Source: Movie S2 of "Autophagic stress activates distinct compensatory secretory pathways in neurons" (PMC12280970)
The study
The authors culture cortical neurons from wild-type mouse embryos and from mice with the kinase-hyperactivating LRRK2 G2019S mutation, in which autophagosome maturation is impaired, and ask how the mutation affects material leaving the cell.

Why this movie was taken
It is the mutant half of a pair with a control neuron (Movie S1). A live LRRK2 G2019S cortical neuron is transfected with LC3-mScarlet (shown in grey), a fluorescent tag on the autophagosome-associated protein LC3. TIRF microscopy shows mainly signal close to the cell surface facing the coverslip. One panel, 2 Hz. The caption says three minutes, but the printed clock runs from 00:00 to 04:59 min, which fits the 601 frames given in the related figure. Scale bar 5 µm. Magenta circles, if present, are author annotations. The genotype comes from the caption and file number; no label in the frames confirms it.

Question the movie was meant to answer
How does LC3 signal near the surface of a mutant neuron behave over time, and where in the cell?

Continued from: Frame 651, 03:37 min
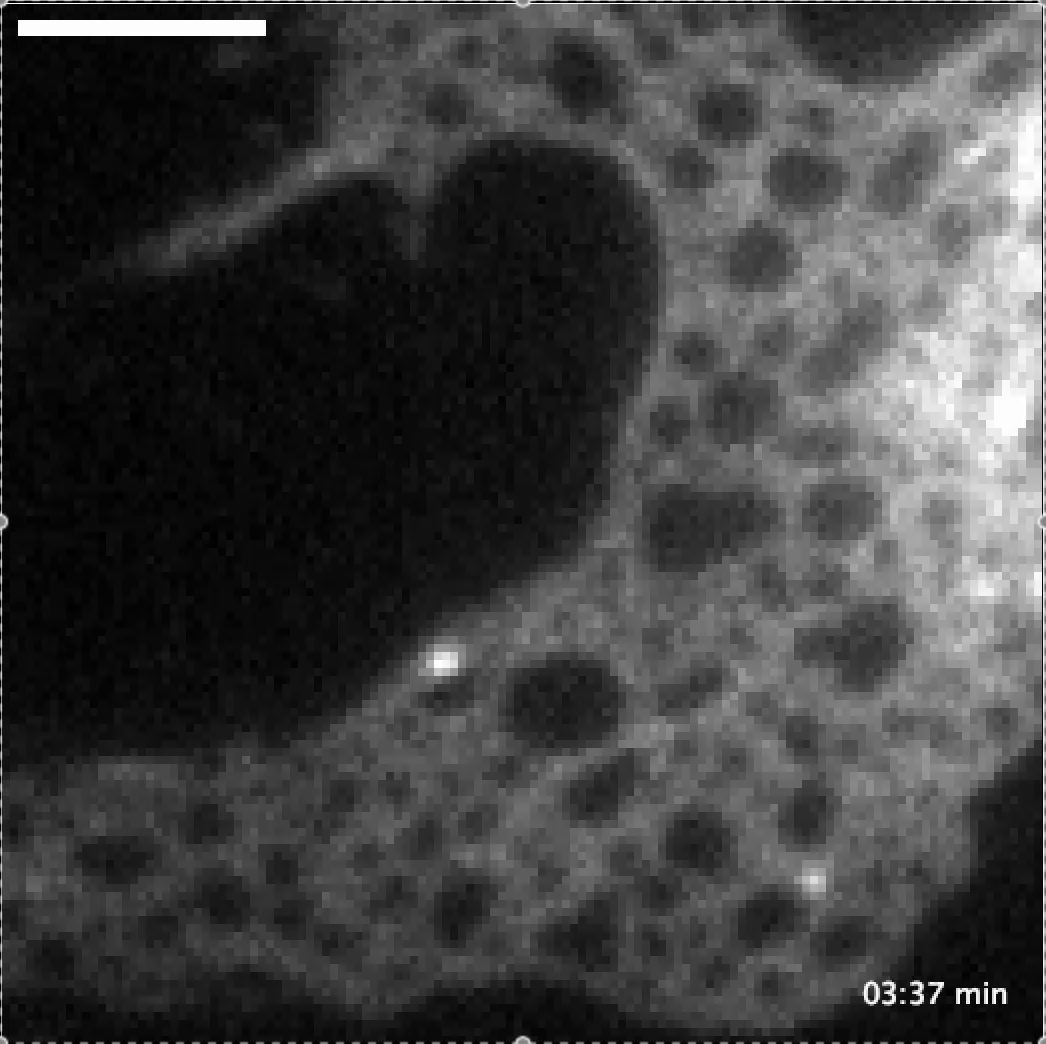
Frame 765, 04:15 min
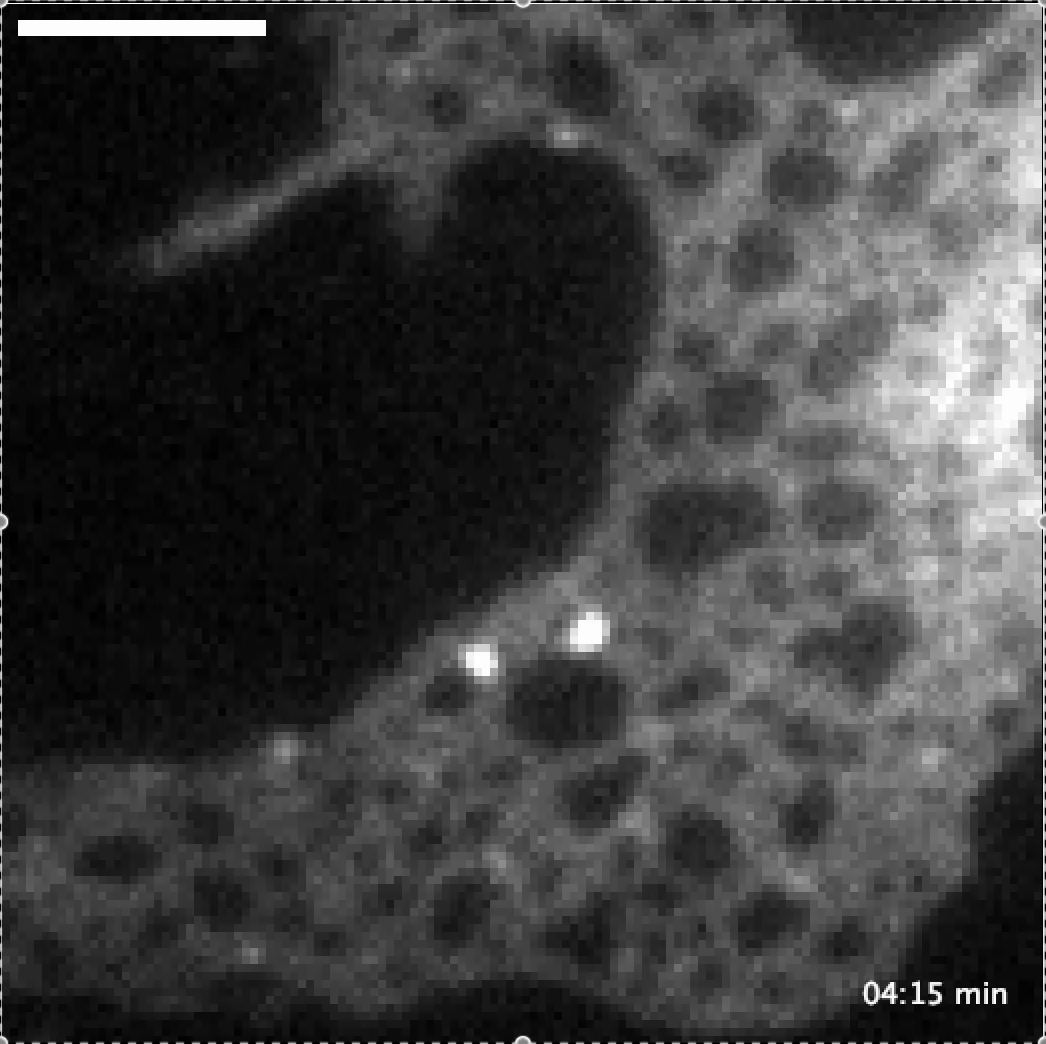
LC3-bearing organelles are again collecting near the concave margin. The organelle there dims at about 03:46 while stepping 0.6 µm toward the large LC3-excluding area, stays faintly visible in the gap between two such areas, and rebrightens there by 03:53, getting brighter up to 04:15. It is therefore probably one organelle sinking and rising. The lower outer organelle fades later, near 03:57, and recovers only by 04:07, so a shared focus change does not explain both.

Two others arrive by the same stretch of margin. One appears at 03:53, slides about a micrometre away and is gone by 03:57. A brighter one, about 0.8 µm across, enters at 04:11 and travels about 1.4 µm in four seconds to the large excluding area, so arrivals are carried in along a shared route rather than simply appearing there.

A circled punctum lights up at 04:02 within 0.7 µm of the 03:26 burst, reaches full brightness in a few seconds, holds still and fades over about two seconds to be gone by 04:15. The faint spots 2–3 µm away appear before it has faded, so they are not the same organelle having moved. Release or descent into the cell remains possible, without a spreading cloud.

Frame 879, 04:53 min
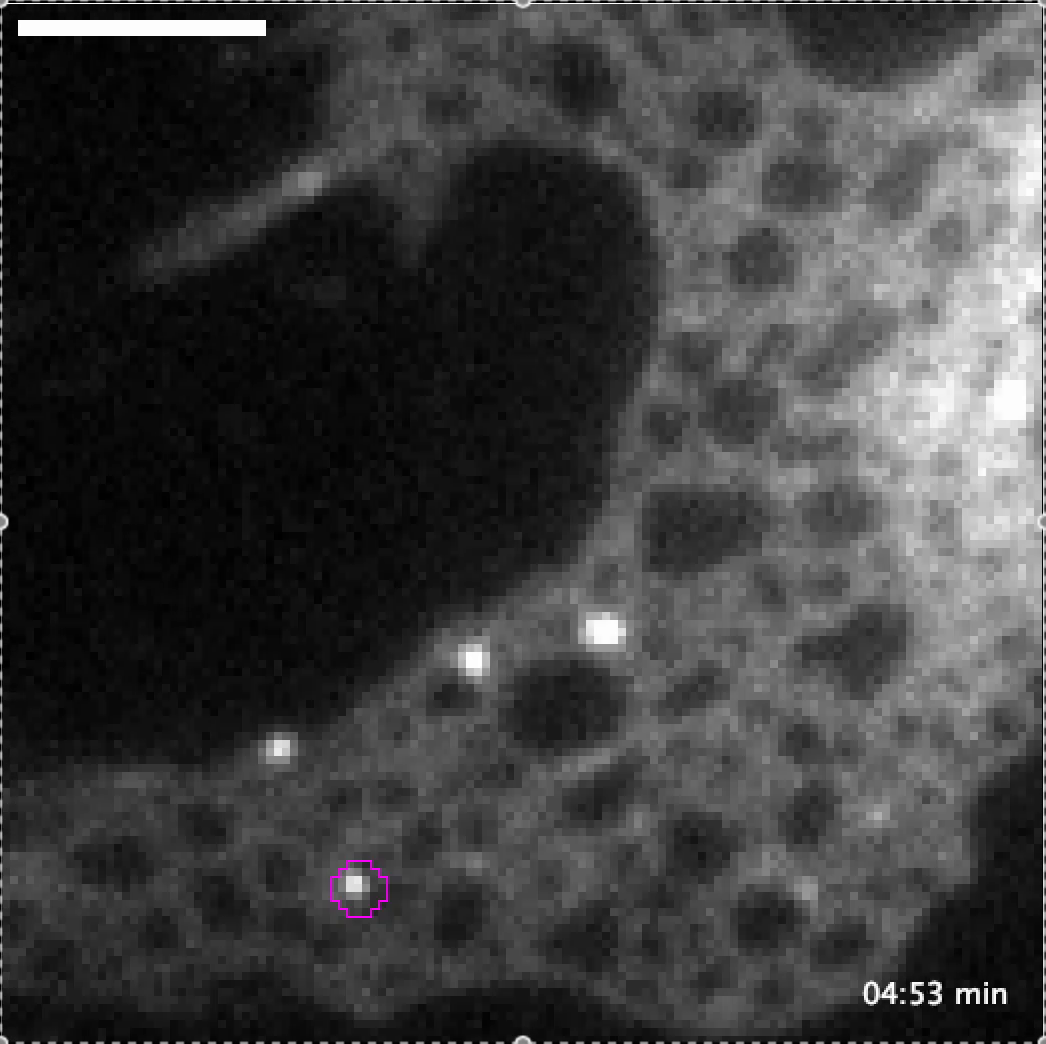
LC3-bearing organelles now show both lasting retention and directed travel in this neuron. Of the two brightest beside the concave margin, one is held within about 0.1 µm for the full 38 seconds, so it is probably tethered near the membrane. The other still runs about 0.8 µm further along the margin until 04:20, returns by about a micrometre by 04:28 and only then stays near the large LC3-excluding area, which suggests looser capture or opposing motors. A third, farther along the margin, is faint at first and then brightens almost in place, probably settling closer to the surface.

Another spot waits near the lower outer side until about 04:28, dims as it creeps inward, and then probably crosses about 2 µm between 04:31 and 04:33, roughly 1.5 µm/s. It backs up about half a micrometre, advances again, and is lost by about 04:49. Motor transport with pauses and reversals explains this path, and loss after movement could simply be descent into the cell.

The newly circled punctum brightens in place from a faint spot over about two seconds before 04:53. It lies within about 0.2 µm of the burst that ended at 04:14, so a fixed release site, or one organelle that keeps rising to the surface, are both possible.

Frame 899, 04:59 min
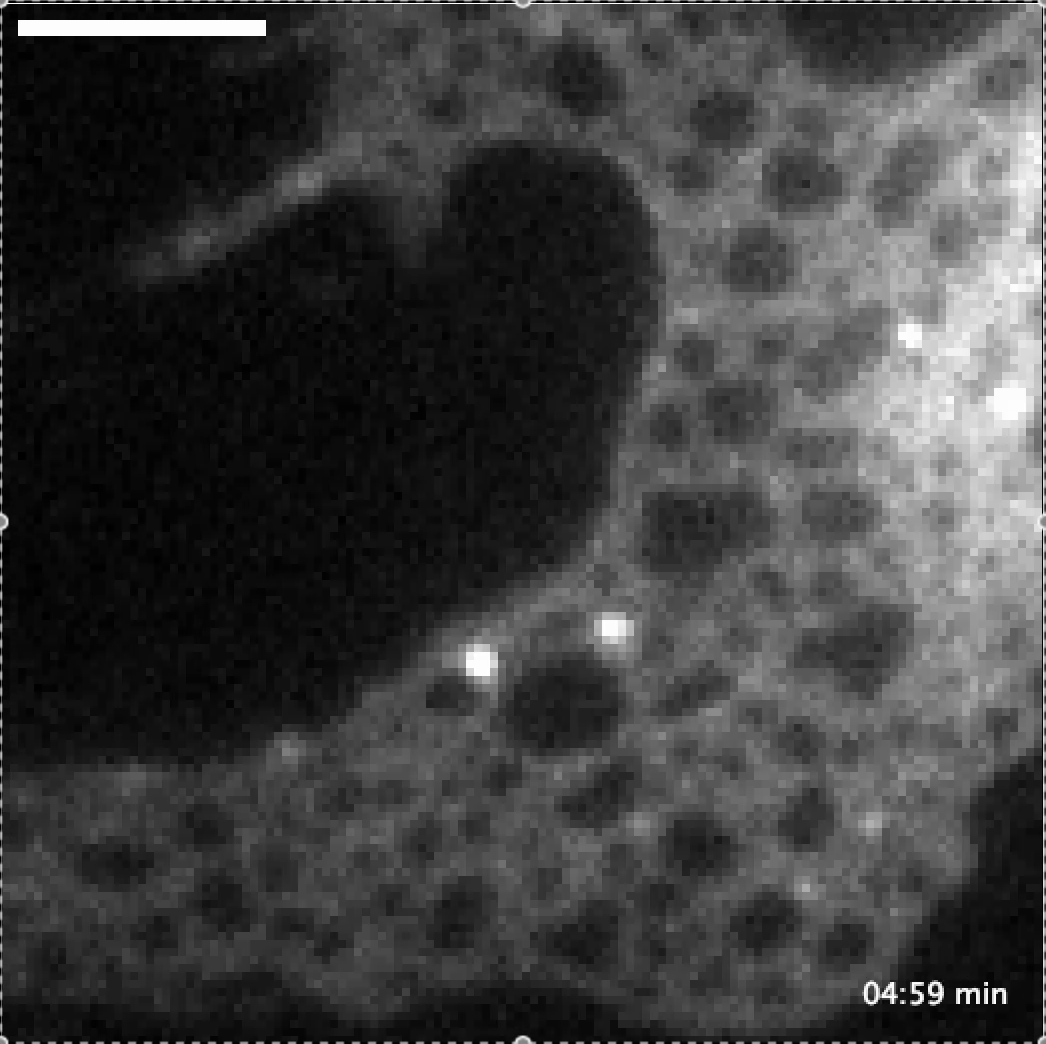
LC3-bearing organelles end the recording with three different fates. The circled punctum where the lower process joins the broad region brightens until 04:54 and then disappears within less than a second, after about four seconds at the surface. It is lost in place, with no displaced spot nearby, which makes sideways transport less likely, and its surroundings do not brighten. Fusion and release would fit, but so would descent out of the TIRF layer. This is the third circled burst within about 0.7 µm: fusion would need several organelles using one site, whereas a single organelle bobbing in depth would have to survive each time.

The organelle farther along the concave margin instead fades over several seconds almost in place, leaving a faint remnant. The settling suggested earlier was therefore short-lived, and gradual retreat is probably the better reading. The two organelles beside the LC3-excluding areas remain, so tethering is likely and general bleaching cannot explain the losses. A new punctum appears near the bright cytoplasm. In this neuron, then, lingering and brief LC3 structures coexist to the end, while secretion itself stays unproven.

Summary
Autophagosomes enclose worn-out material in LC3-coated membrane, then normally mature by fusing with endolysosomes as motors carry them toward the soma. This neuron shows free LC3 as cytosolic haze and candidate LC3-coated organelles as puncta near the surface. Three modest puncta stand out at 00:00; the one in the lower process stays until 02:38. Many other visits are brief, and LC3 streaks, probably tubules or elongated organelles, slide between LC3-excluding areas. From about 01:57 several organelles linger for tens of seconds. One that arrives at 02:13 can be followed along the concave margin, with one dim spell, to the end; it shuttles for over a minute and is nearly fixed after 03:55. Others move at up to 1–2 µm/s with pauses and reversals, which suggests motor transport. The authors circle four bursts, at 00:33–00:40, 03:26–03:29, 04:02–04:14 and 04:50–04:54. At 04:59 two bright organelles remain near the concave margin and two near the bright cytoplasm, so retention and rapid turnover coexist.

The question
The movie answers this partly. LC3 structures appear, linger, move and disappear across the broad region, probably the soma margin, and in the lower process, but not evenly: the concave margin beside the large LC3-excluding area is visited repeatedly, and three of the four circled bursts fall within about 0.7 µm where the process joins the broad region. The circled bursts last about 7, 4, 12 and 4 s by the printed clock; only the third reaches the 10–120 s stated with Movie S1, unless that clock is wrong. Other puncta also vanish abruptly in place (02:38, 02:41) without being circled. All these are candidate secretion events, but with no visible spreading cloud and no fusion marker, descent out of the TIRF layer fits as well. The control neuron of Movie S1 has one circled event, a faint spot of about a minute, and several large puncta that persist throughout, so lingering alone is not a mutant feature. One cell each cannot show a mutation effect; that needs counts from many neurons.

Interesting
1. Organelles repeatedly enter by the same stretch of concave margin (00:55, 02:13, 03:53, 04:11), and two then slide to the large excluding area, where the 00:33 burst also sat. A cytoskeletal track ending at tethers would explain this. Confidence is moderate for reuse, low for mechanism. Test it by imaging microtubules, actin and exocyst with LC3, and comparing arrivals with randomised positions.

2. Bright puncta become more prominent: on average fewer than about one strong punctum is visible at a time in the first two minutes, but mostly two or three later, although the haze dims by about a tenth. This could mean impaired clearance, light stress or LC3 joining damaged lysosomes. Confidence is high for this cell, low for cause. Vary the light dose, add a LRRK2 inhibitor, and image lipidation-deficient LC3 and lysosomes.

3. The circled bursts at 03:26, 04:02 and 04:50 share nearly one site. Either this is a release hotspot or one organelle keeps rising into view. Confidence is high for the position, low for fusion. Test with a pH-sensitive tag on a luminal or membrane cargo, imaged together with LC3.

